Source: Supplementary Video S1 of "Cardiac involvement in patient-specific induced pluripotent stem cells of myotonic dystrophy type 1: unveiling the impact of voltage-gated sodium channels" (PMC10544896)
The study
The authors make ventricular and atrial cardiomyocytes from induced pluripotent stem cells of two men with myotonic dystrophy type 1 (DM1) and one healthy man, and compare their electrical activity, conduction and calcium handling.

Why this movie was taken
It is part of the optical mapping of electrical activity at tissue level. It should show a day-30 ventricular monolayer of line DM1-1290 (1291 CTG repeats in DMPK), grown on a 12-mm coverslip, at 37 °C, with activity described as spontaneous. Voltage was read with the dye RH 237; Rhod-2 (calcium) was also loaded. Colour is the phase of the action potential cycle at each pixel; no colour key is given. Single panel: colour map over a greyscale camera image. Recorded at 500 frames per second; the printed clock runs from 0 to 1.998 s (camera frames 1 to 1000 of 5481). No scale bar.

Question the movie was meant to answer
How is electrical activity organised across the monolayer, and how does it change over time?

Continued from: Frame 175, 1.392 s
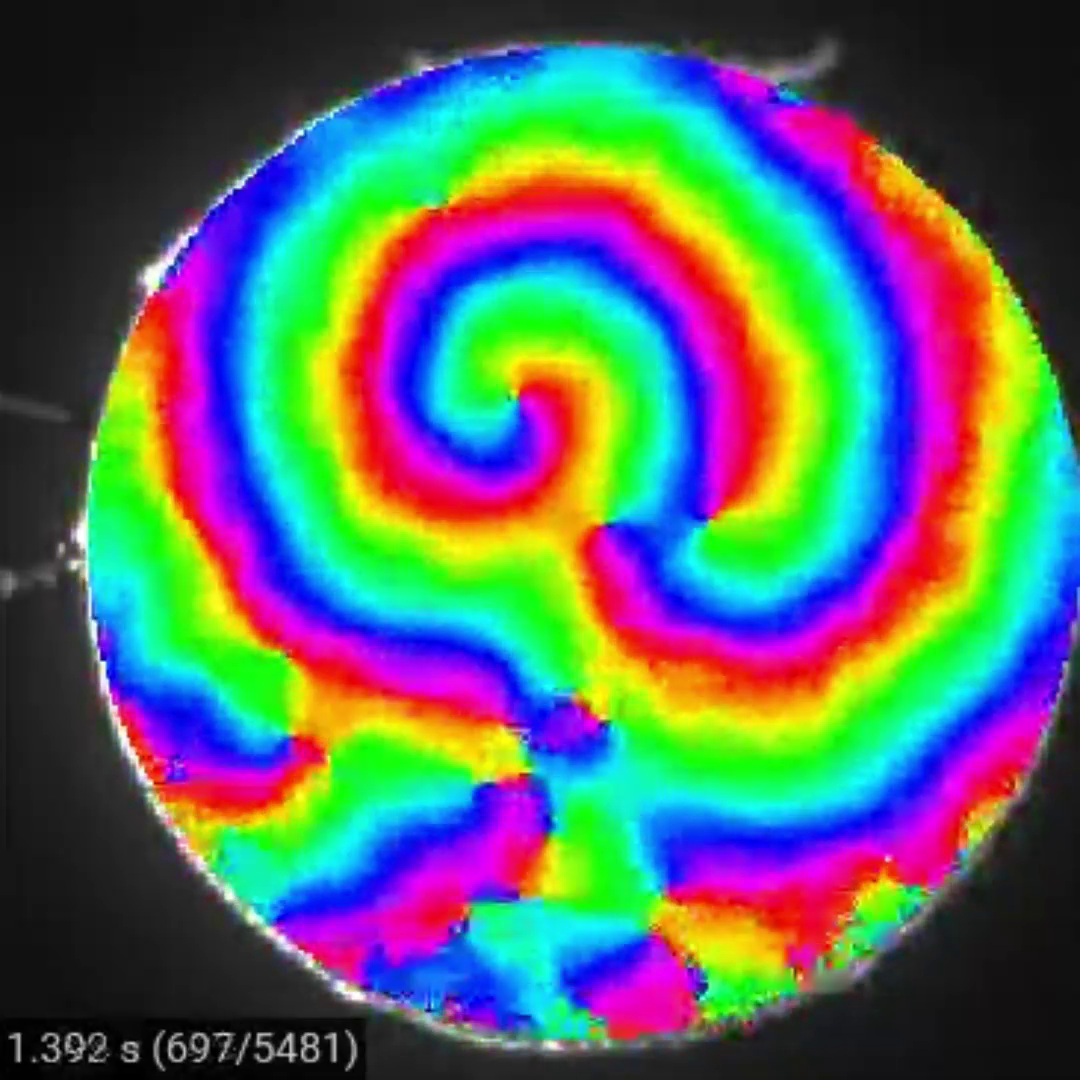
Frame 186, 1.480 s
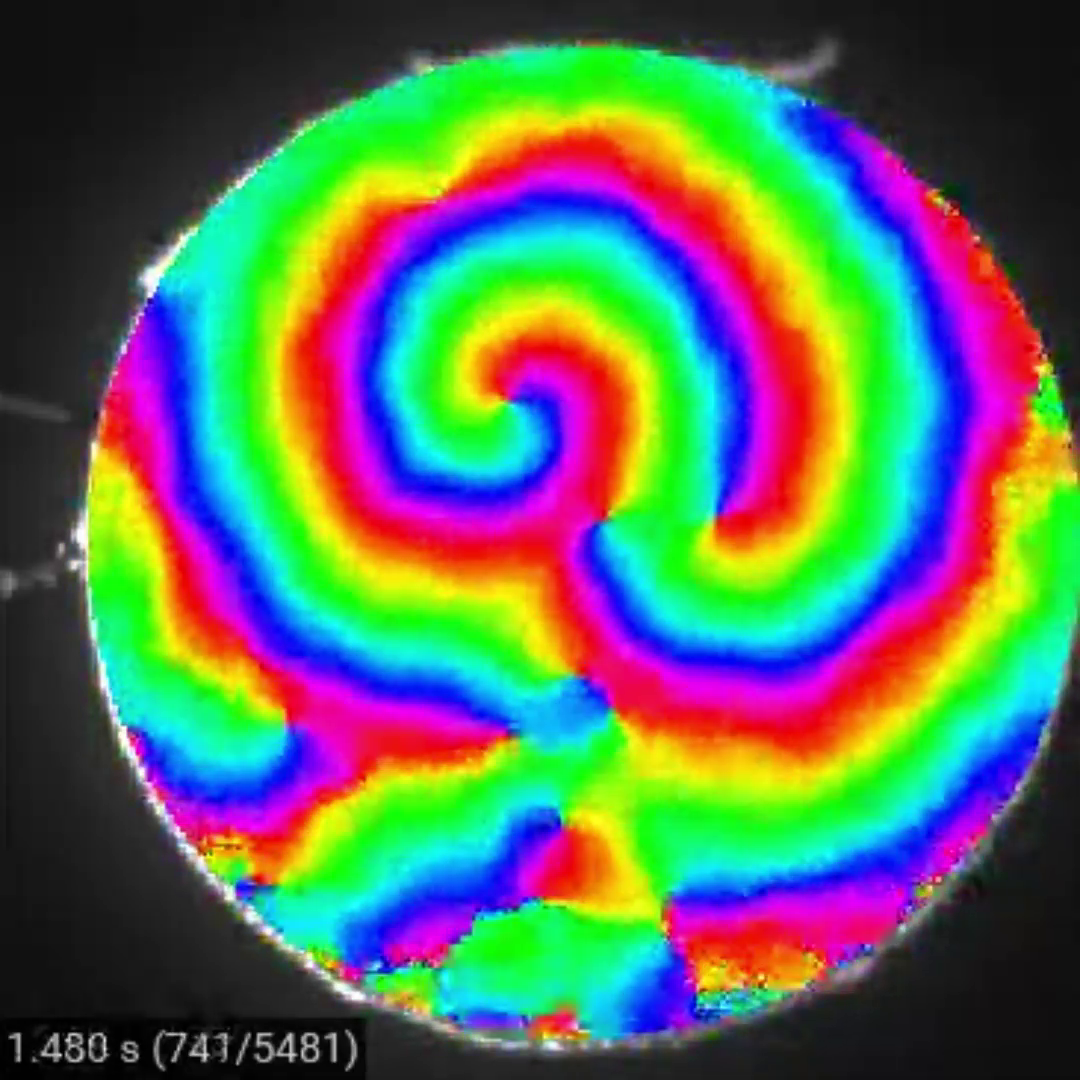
Re-entry approaches its fourth full turn: the spiral has rotated counterclockwise by about another quarter around an unmoved core, to about three and three-quarters. Early in this interval the front spanning the gap split. The core's arm now ends at the farther clockwise break and a separate front leaves the nearer one, close to the stage of 688 ms and 1.056 s, so the shared cycle near 0.39 s continues. An arm of the main spiral is again meeting the lower-left pivot.

The out-of-step cells change little for about 50 ms, then advance, gaining roughly a fifth of a cycle and blending with the front from the left and the tissue beneath. This pause comes later in the cycle than the one before it, so their lag is not confined to one set stage. Weak, uneven input from neighbours could cause this, but so could a small, noisy voltage signal.

In the small lower patch, the front is now partway across, moving rightward. Tissue beneath advances less, again through delayed activation or weak signal.

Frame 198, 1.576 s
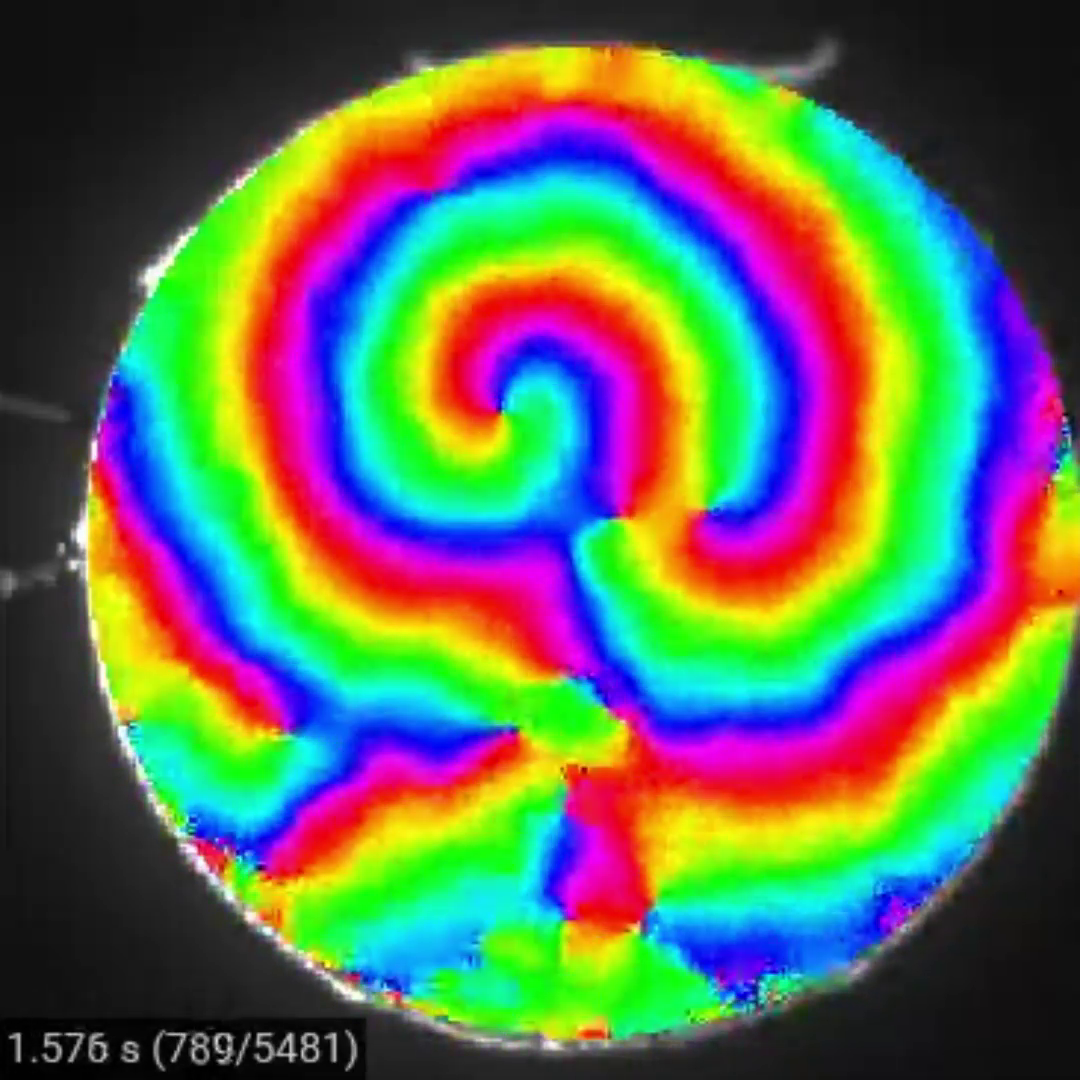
Re-entry begins its fifth turn: the spiral has rotated counterclockwise by about another quarter around a nearly unmoved core. The core's arm again ends at the nearer clockwise break while the outer arm runs down beside it, close to the arrangement of 462 ms, 832 ms and 1.192 s. Its fourth appearance, 0.38 s after the third, shows the pivots still sharing one cycle of about 0.39 s. An arm of the main spiral has also met the lower-left pivot again. Above and left of the core, the front parts briefly at the slow cells, at about 1.54 s, a smaller gap than the one near 1.1 s.

The out-of-step cells advance gradually by about a quarter cycle, without a pause this time. Tissue beneath them advances about as much, a phase step remains between them, and the front from the left now stops at their edge.

In the small lower patch, the leading part of the crossing front links with the main front above and to its right, while later phases crowd along the patch's left border, probably because cells there conduct slowly. The front's upper end shifts toward the out-of-step cells, so that pivot may not be firmly anchored, though weak signal could also move it.

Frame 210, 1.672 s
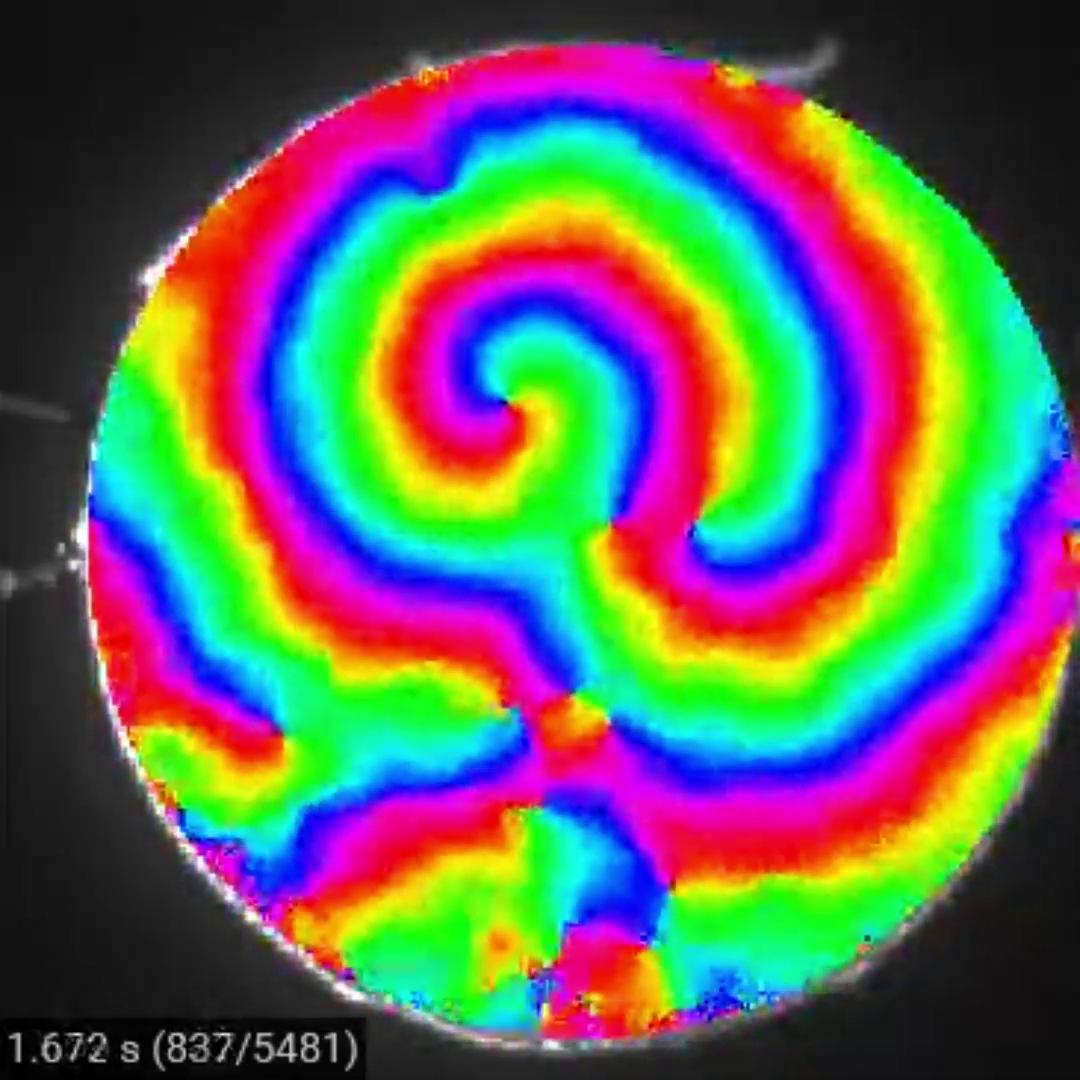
Re-entry continues into its fifth turn: the spiral has rotated counterclockwise by about a quarter, its core nearly unmoved. The inner front has again reached the nearer clockwise break, close to the stage of 576 ms, 942 ms and 1.302 s, so the cycle near 0.39 s holds. The lower-left pivot has separated from the main arm on schedule.

Above and left of the core, a small gap in the front lasts until about 1.61 s and then closes. Cells there hold nearly one phase while the front on either side moves outward, deepening the kink. This local delay of up to a quarter cycle fits slow conduction or late recovery there.

The front beside the out-of-step cells breaks at them again. They slow for about 40 ms, then advance faster and approach the tissue beneath, gaining a quarter cycle in all. One cycle ago they advanced first and slowed later, so the break is regular but their own timing is not, perhaps because input or signal is weak.

In the small patch, the front has crossed to the right border and is joining the main front; its upper end drifts back from the out-of-step cells, so that pivot probably wobbles.

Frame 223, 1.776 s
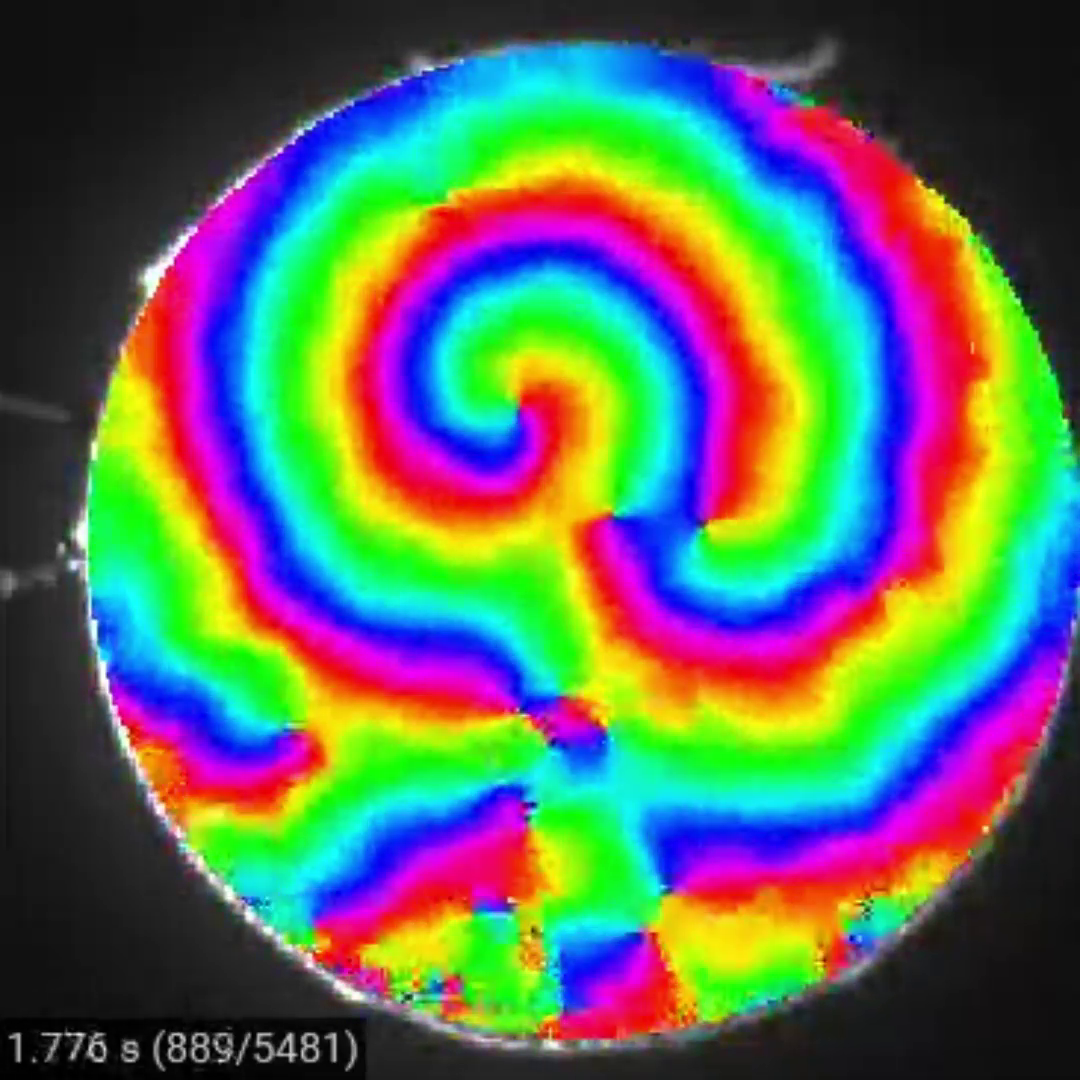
Re-entry brings the sheet past four and a half turns, the spiral rotating counterclockwise by slightly over a quarter around an unmoved core. The inner front again spans the gap between the two clockwise breaks, much as at 1.392 s, so the shared cycle near 0.39 s holds. Above and left of the core, the delayed cells have caught up and the kinked front has straightened beyond them, leaving a slight notch where the next arrives. On this pass those cells are therefore slow rather than blocked.

The out-of-step cells slow for about 40 ms, then advance to roughly a fifth of a cycle in total as the front from the left meets them. They also slowed near 0.97 and 1.33 s, roughly one cycle apart, so one slowing may recur at this stage. Waiting for input fits, though a small signal could mimic it.

Beneath them, tissue moves ahead and the front parts on either side of the small patch. Its left part waits at the left border, where a sharp phase step suggests delayed entry.

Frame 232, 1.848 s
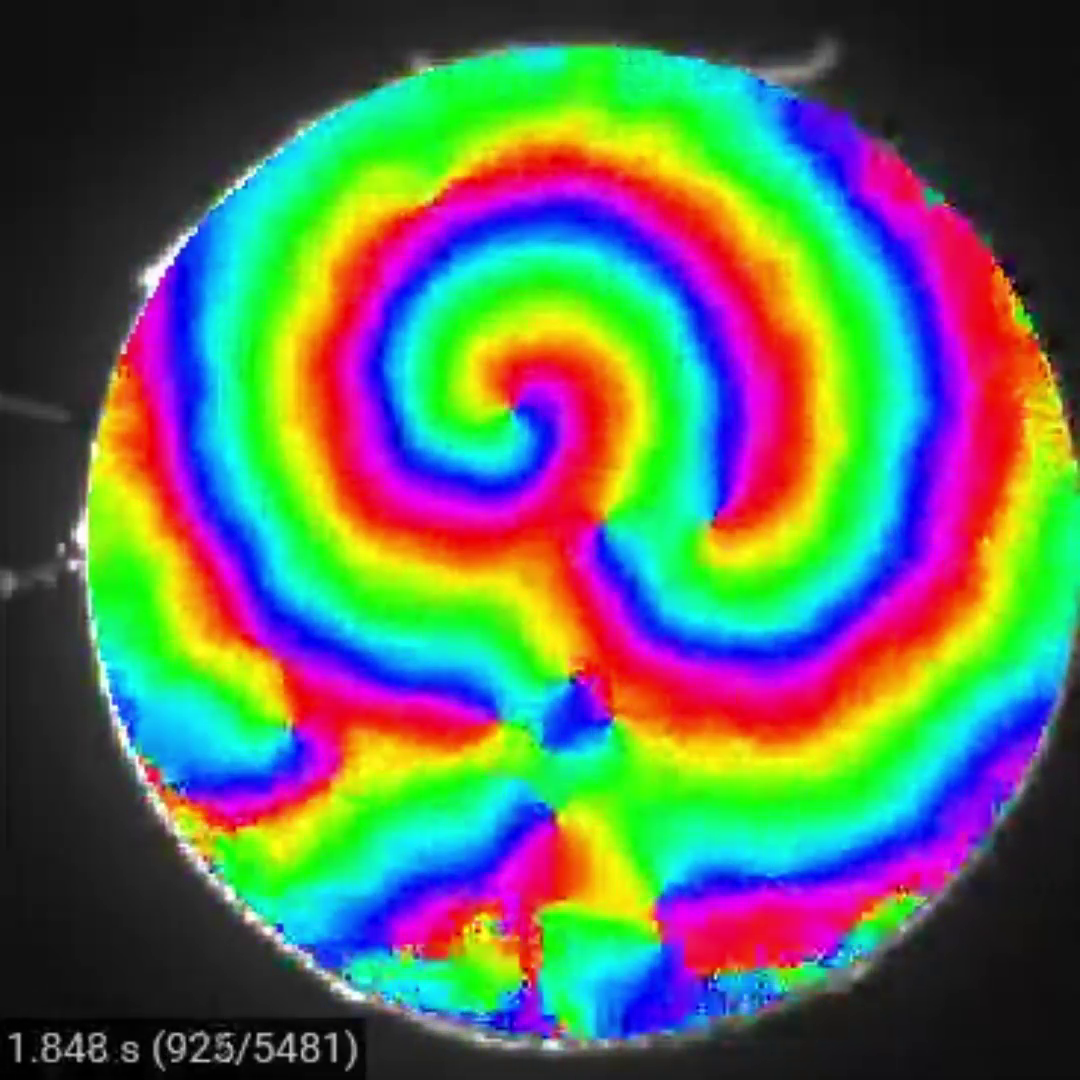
Re-entry nears the end of its fifth turn, the spiral rotating counterclockwise by about a fifth around an unmoved core, to about four and three-quarter turns. Cells in the gap between the clockwise breaks have moved on together, splitting the front there: the core's arm ends at the farther break and a separate front leaves the nearer one. An arm of the main spiral is also meeting the lower-left pivot again. Both are close to the stage of 1.480 s, 368 ms earlier, so the pivots still share one cycle of about 0.39 s.

In the small lower patch, the front that waited at the left border is now entering. The abrupt phase step has softened into a gradient moving rightward, which favours slow, delayed conduction there over complete block.

The out-of-step cells advance by about a fifth of a cycle without a clear pause, at the pace of the sheet. The pause seen before 1.480 s, about one cycle earlier, therefore does not repeat, which argues against a fixed stepwise advance. Their brief links to the front from the left still flicker, so weak signal remains possible.

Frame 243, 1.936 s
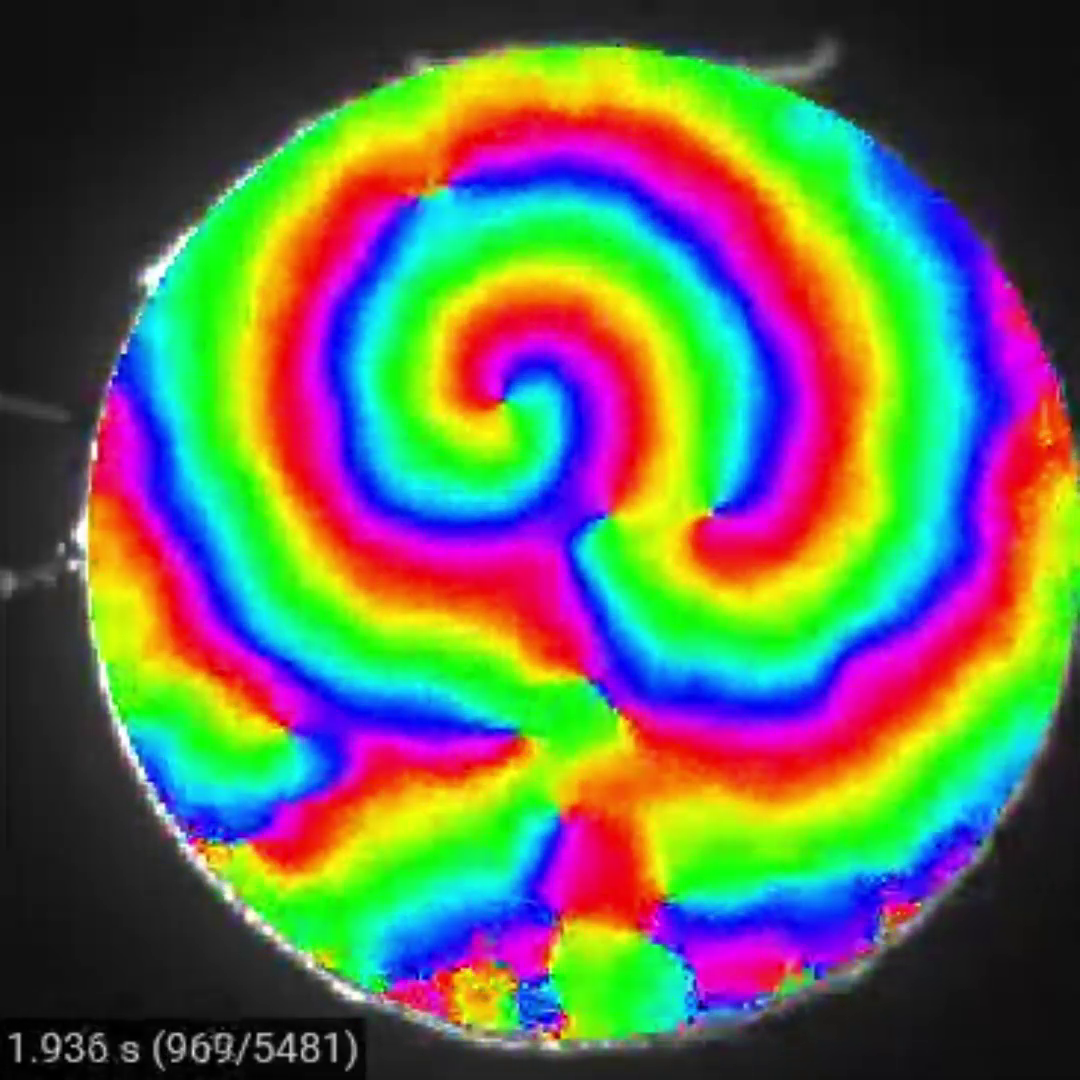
Re-entry is now completing its fifth turn: the spiral has rotated counterclockwise by about a quarter around an almost unmoved core. The core's arm and the outer arm converge at the nearer clockwise break, while the lower-left pivot meets an arm of the main spiral. Both were close to this stage at 1.576 s, 360 ms earlier, so the shared cycle near 0.39 s holds.

Above and left of the core, the slow cells hold back while their neighbours move ahead, and the passing front again has a small gap at them, as it did at about 1.54 s and, more widely, near 1.1 s. Conduction there probably fails on some passes and is only delayed on others, although the front continues on both sides and no lasting pivot forms.

The out-of-step cells advance smoothly by about a third of a cycle, with no pause, slightly faster than the sheet. The front from the left again stops at their edge. In the small lower patch, the front spreads rightward and links with the main front above, while phases crowd at the left border, consistent with slow entry.

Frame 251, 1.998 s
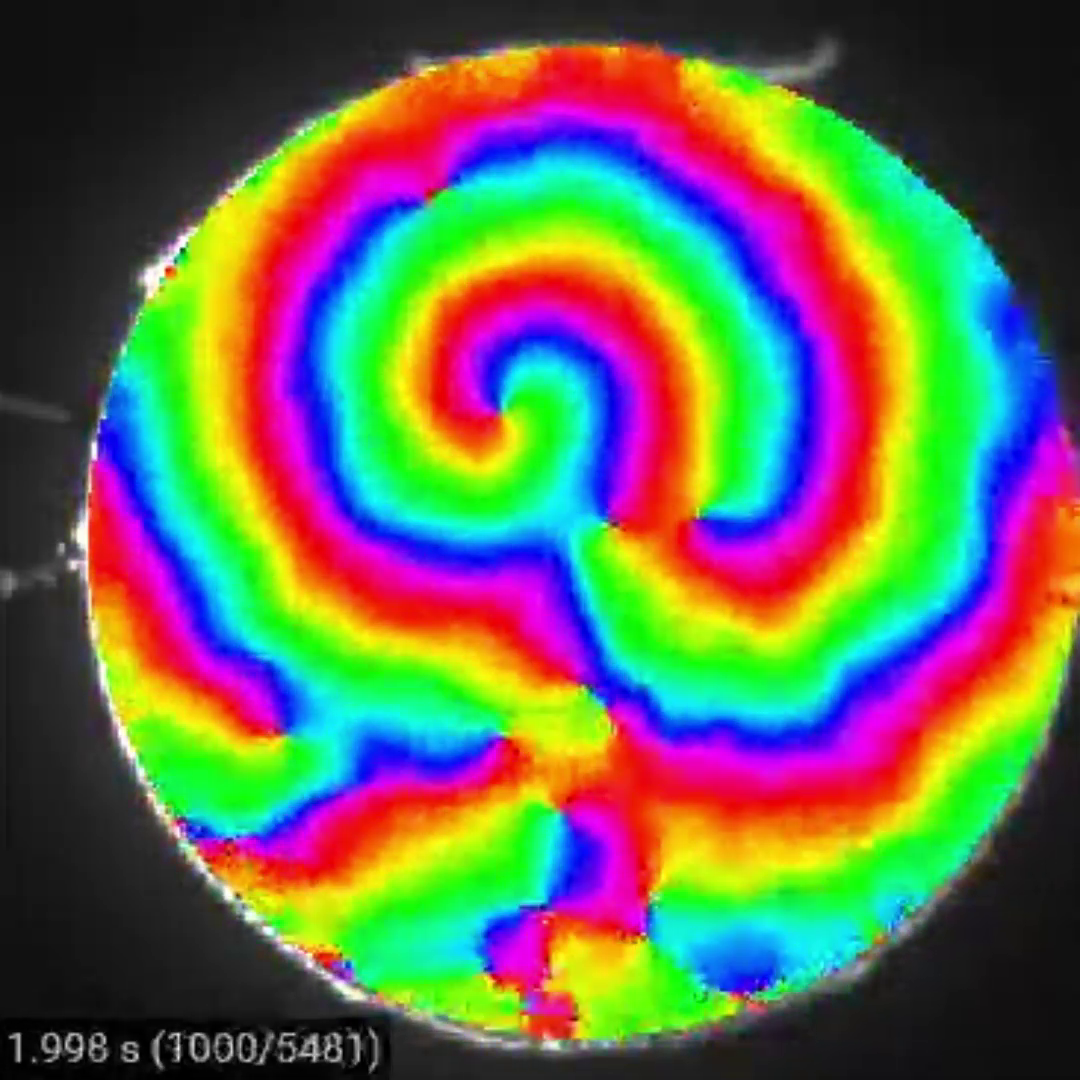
Re-entry still drives the sheet as this clip ends: the spiral has turned counterclockwise by about another sixth, making just over five turns on an almost unmoved core. The converging arms have parted, leaving the core's arm at the nearer clockwise break, and the lower-left pivot has separated from the main arm on schedule.

The out-of-step cells advance by about an eighth of a cycle without stopping, slightly behind the sheet, while the front beside them breaks at their upper edge. Above and left of the core, the gap narrows but has not fully closed when the clip ends, so this pass is not yet shown to be only delayed. In the small lower patch, the front moves rightward from the left border.

Throughout, activity stays organised by several pivots sharing one cycle of about 0.39 s, probably held by fixed weak spots. Without the control sheet, this cannot be attributed to DM1.

